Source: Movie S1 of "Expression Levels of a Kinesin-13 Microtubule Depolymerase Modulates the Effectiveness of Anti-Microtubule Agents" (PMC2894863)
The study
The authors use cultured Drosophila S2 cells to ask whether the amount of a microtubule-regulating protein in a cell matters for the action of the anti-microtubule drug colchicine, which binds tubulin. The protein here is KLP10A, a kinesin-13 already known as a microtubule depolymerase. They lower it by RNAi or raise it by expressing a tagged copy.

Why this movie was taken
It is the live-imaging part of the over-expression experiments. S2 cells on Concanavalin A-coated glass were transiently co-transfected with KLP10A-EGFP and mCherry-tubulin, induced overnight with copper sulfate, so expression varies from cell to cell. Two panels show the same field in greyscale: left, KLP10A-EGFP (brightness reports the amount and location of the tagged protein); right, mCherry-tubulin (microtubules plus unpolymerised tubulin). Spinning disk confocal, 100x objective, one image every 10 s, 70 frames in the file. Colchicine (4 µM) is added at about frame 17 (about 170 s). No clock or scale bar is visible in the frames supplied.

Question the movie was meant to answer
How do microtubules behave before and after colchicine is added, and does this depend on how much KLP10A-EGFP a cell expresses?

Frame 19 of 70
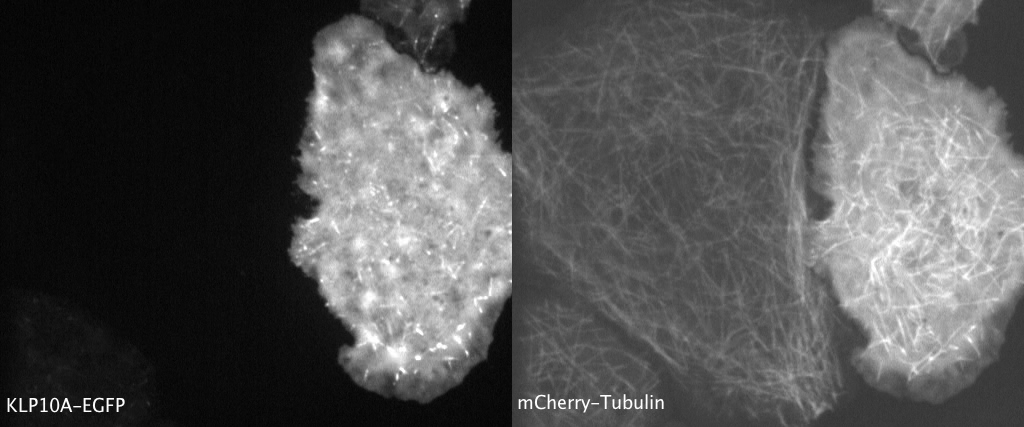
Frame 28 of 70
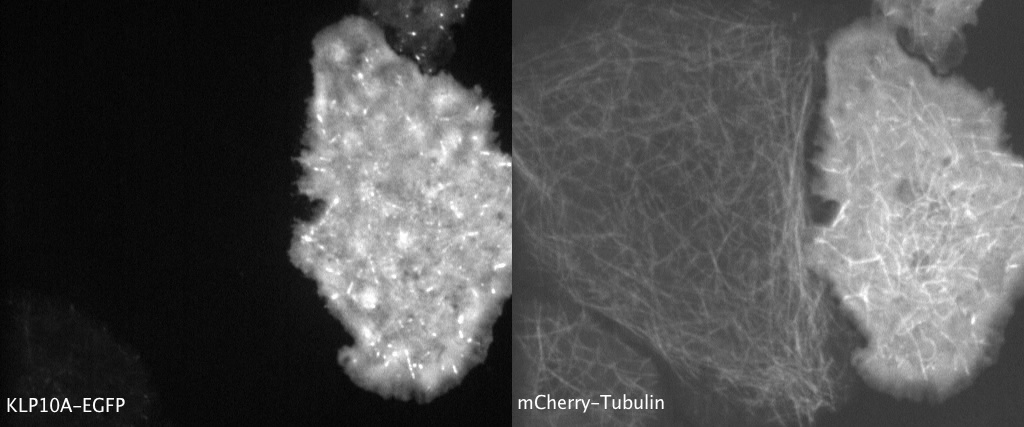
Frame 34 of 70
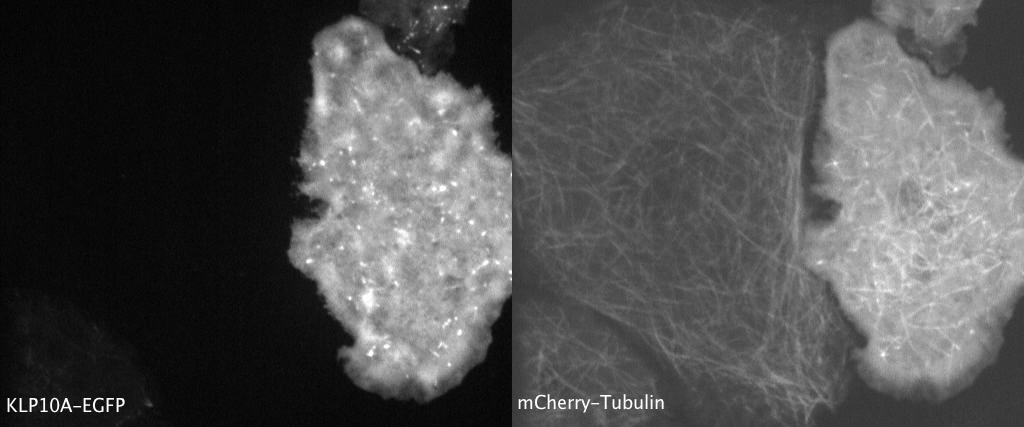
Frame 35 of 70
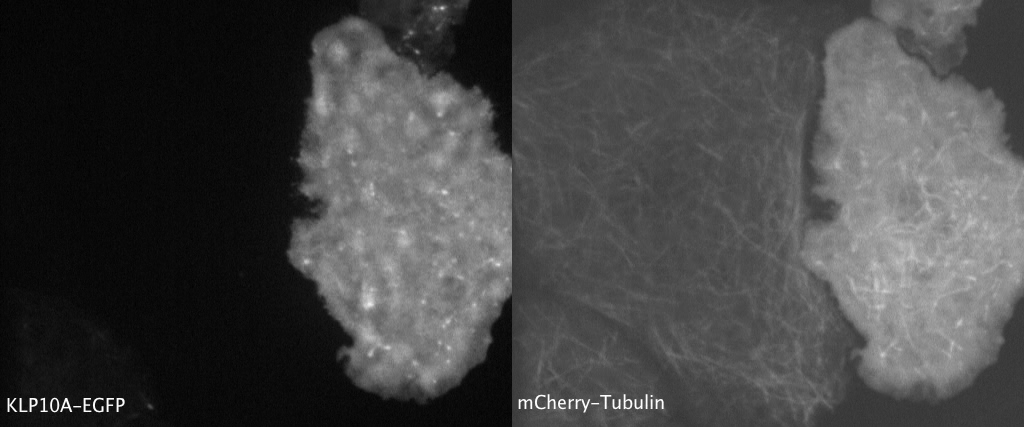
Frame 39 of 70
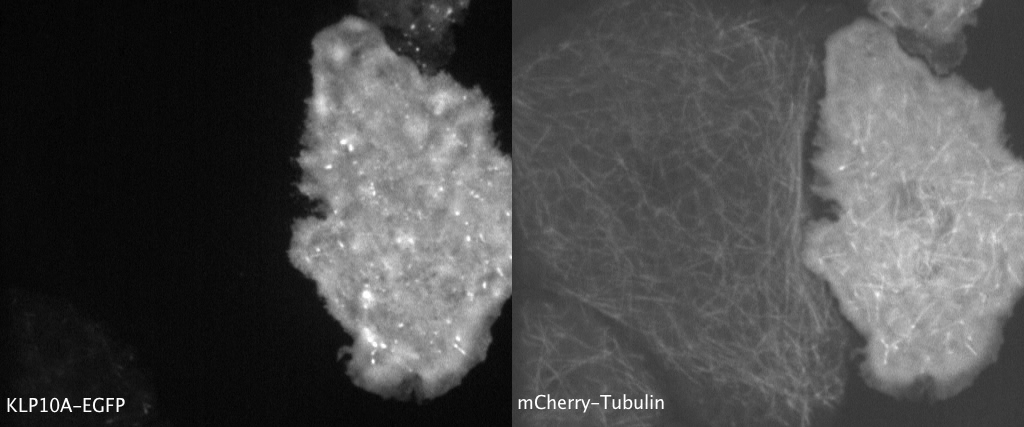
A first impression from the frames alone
KLP10A-EGFP changes from rods and lattice lines to compact round puncta and does not change back. Seen: rods and faint lines are common in sharp frames 15, 19, 24 and 30. Equally sharp frames 46, 48, 58 and 64 show almost only round spots, so blur does not explain the change. Established: in interphase cells KLP10A is reported to stay on plus ends after EB1 leaves (PMC4154291). Inference: ends stall but keep the motor as a cap, while the elongated growing-end or lattice pool is lost. The drug may therefore alter where the depolymerase sits as well as poison tubulin. Remnants or aggregates remain possible.

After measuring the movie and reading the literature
Motor streaks give way to dots after colchicine
In one filmed cell, after colchicine was added, a protein that dismantles microtubules gradually appeared less as streaks and more as round dots; in a neighbouring cell, one of three dots followed kept tubulin and grew brighter after no microtubule could be seen there.

What is missing comes first: there is one movie, no vehicle wash, no EB1 marker and no photobleaching. Whether colchicine itself causes the change, and what the dots are, is untested.

What is seen: in the one bright cell, KLP10A-EGFP marks short rods and faint lines early and mainly round dots late. Focus drifts badly, so frames were matched by the sharpness of a neighbour with no KLP10A signal. The ratio of rod-like to round peaks fell from 0.95 to 0.61 in one match and 1.14 to 0.63 in another; aspect ratio fell in both, and artificial blur did not copy this. Against it, long objects hardly fell in the first match, rod fraction among the top 60 peaks stayed flat, a cruder segmentation showed little, and dots were present from the start. The change is real but partial and gradual, with no clear return.

The movie labels colchicine at frames 7-9, while Methods say frame 17. By the label, rods outlast addition by 15-25 frames, and only six frames are before the drug.

The loss of rods runs beside the loss of tubulin filaments. The ordinary reading is that streaks need growing ends and lattice, and both are vanishing. EB1-dependent targeting of KLP10A is reported, and another drug abolishes EB1 comets.

The dots remain less clear. In the thin extension of a dim neighbour, lines break into dots around frames 25-30 as tubulin lines fade. Of three dots followed, one nearly doubled in both KLP10A and tubulin while hardly moving; one became bright with little tubulin; one dimmed. Low-tubulin spots in the same cell make bleed-through an unlikely source for the first. In the bright cell the strongest dots do not brighten, and for most of the late period are only modestly more persistent. Tubulin relative to KLP10A at peaks does not change. A cap on an intact stalled end does not suit the extension, where no filament is resolved, but is not excluded in the bright cell. Stubs, motor-tubulin clusters and aggregates may coexist.

Fig 3 is this movie and shows the change in its KLP10A row; Fig 4A has a few bright dots. The text mentions neither and only speculates on recruitment to drugged ends. I found no report of kinesin-13 doing this under colchicine, but the key 2005 paper was not available. I score it as a modest new case of a known kind.

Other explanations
1. Stalled ends keep a KLP10A cap (first reader): about 0.25. For: some late main-cell dots lie by surviving filaments. Against: three extension dots persist where no filament is resolved. Not excluded in the main cell.
2. Inert aggregates, vesicles or autofluorescence: about 0.15. For: one spot lacks tubulin from frame 16; dot B is bright with little tubulin late; over-expression. Against: most peaks carry tubulin and dot A gains both signals. Exchange was not tested.
3. Focus, bleaching or compression: about 0.1. For: strong focus drift, clipping. Against: matched and synthetic-blur tests. For dot A a local height change could raise both channels together; general late focus is softer, which argues against it.
Separate question, the trigger: perfusion, temperature or light rather than colchicine, about 0.15; no vehicle movie. The neighbour with no KLP10A signal keeps its network, against general damage.

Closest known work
Nearest opened: PMC4418738 - a combretastatin derivative abolishes EB1 comets, reversibly. Same kind of event (drug removes growing-end streaks); differs in protein, cell, and outcome (EB1 moves to lattice; KLP10A to dots).
PMC4154291 (opened): KLP10A in oocytes; cites Mennella 2005 that EB1 targets KLP10A to interphase ends and KLP10A remains after EB1 leaves. Same motor, no drug. Mennella 2005 was not found or read and could already show related dots.
PMC12629592 (opened): MCAK binds tip and EB region in vitro; no colchicine test in passages read.
PMC3755979 (opened): KLP10A tubulin cross-linking and rings; S2 mitosis only in passages read.
PMC5503940 and PMC1090566 (search abstracts only): kinesin-13 stabilises curved tubulin; an EB1 mutant forms aggregates.
Left as new: the time course of streaks giving way to dots for KLP10A under colchicine, in one movie; and one dot that gained KLP10A and tubulin.

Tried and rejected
Crude blob segmentation: weak trend, swamped by diffuse patches. Rod fraction in top 60 peaks: flat, against the finding. I then used rod and round counts above a fixed contrast; that choice came after the flat result, so it is supported mainly by the separately defined aspect-ratio measure and by eye. Checks returned nothing (probably time-outs) and support nothing. Blur as cause: rejected. Bleed-through as the whole source of tubulin in dot A: rejected by two low-tubulin spots. General brightening of dots: came out against (top 30 fall 54->47; dot C falls). Strong immobilisation of main-cell dots: not supported for frames 43-60. A 1 px channel offset was corrected.

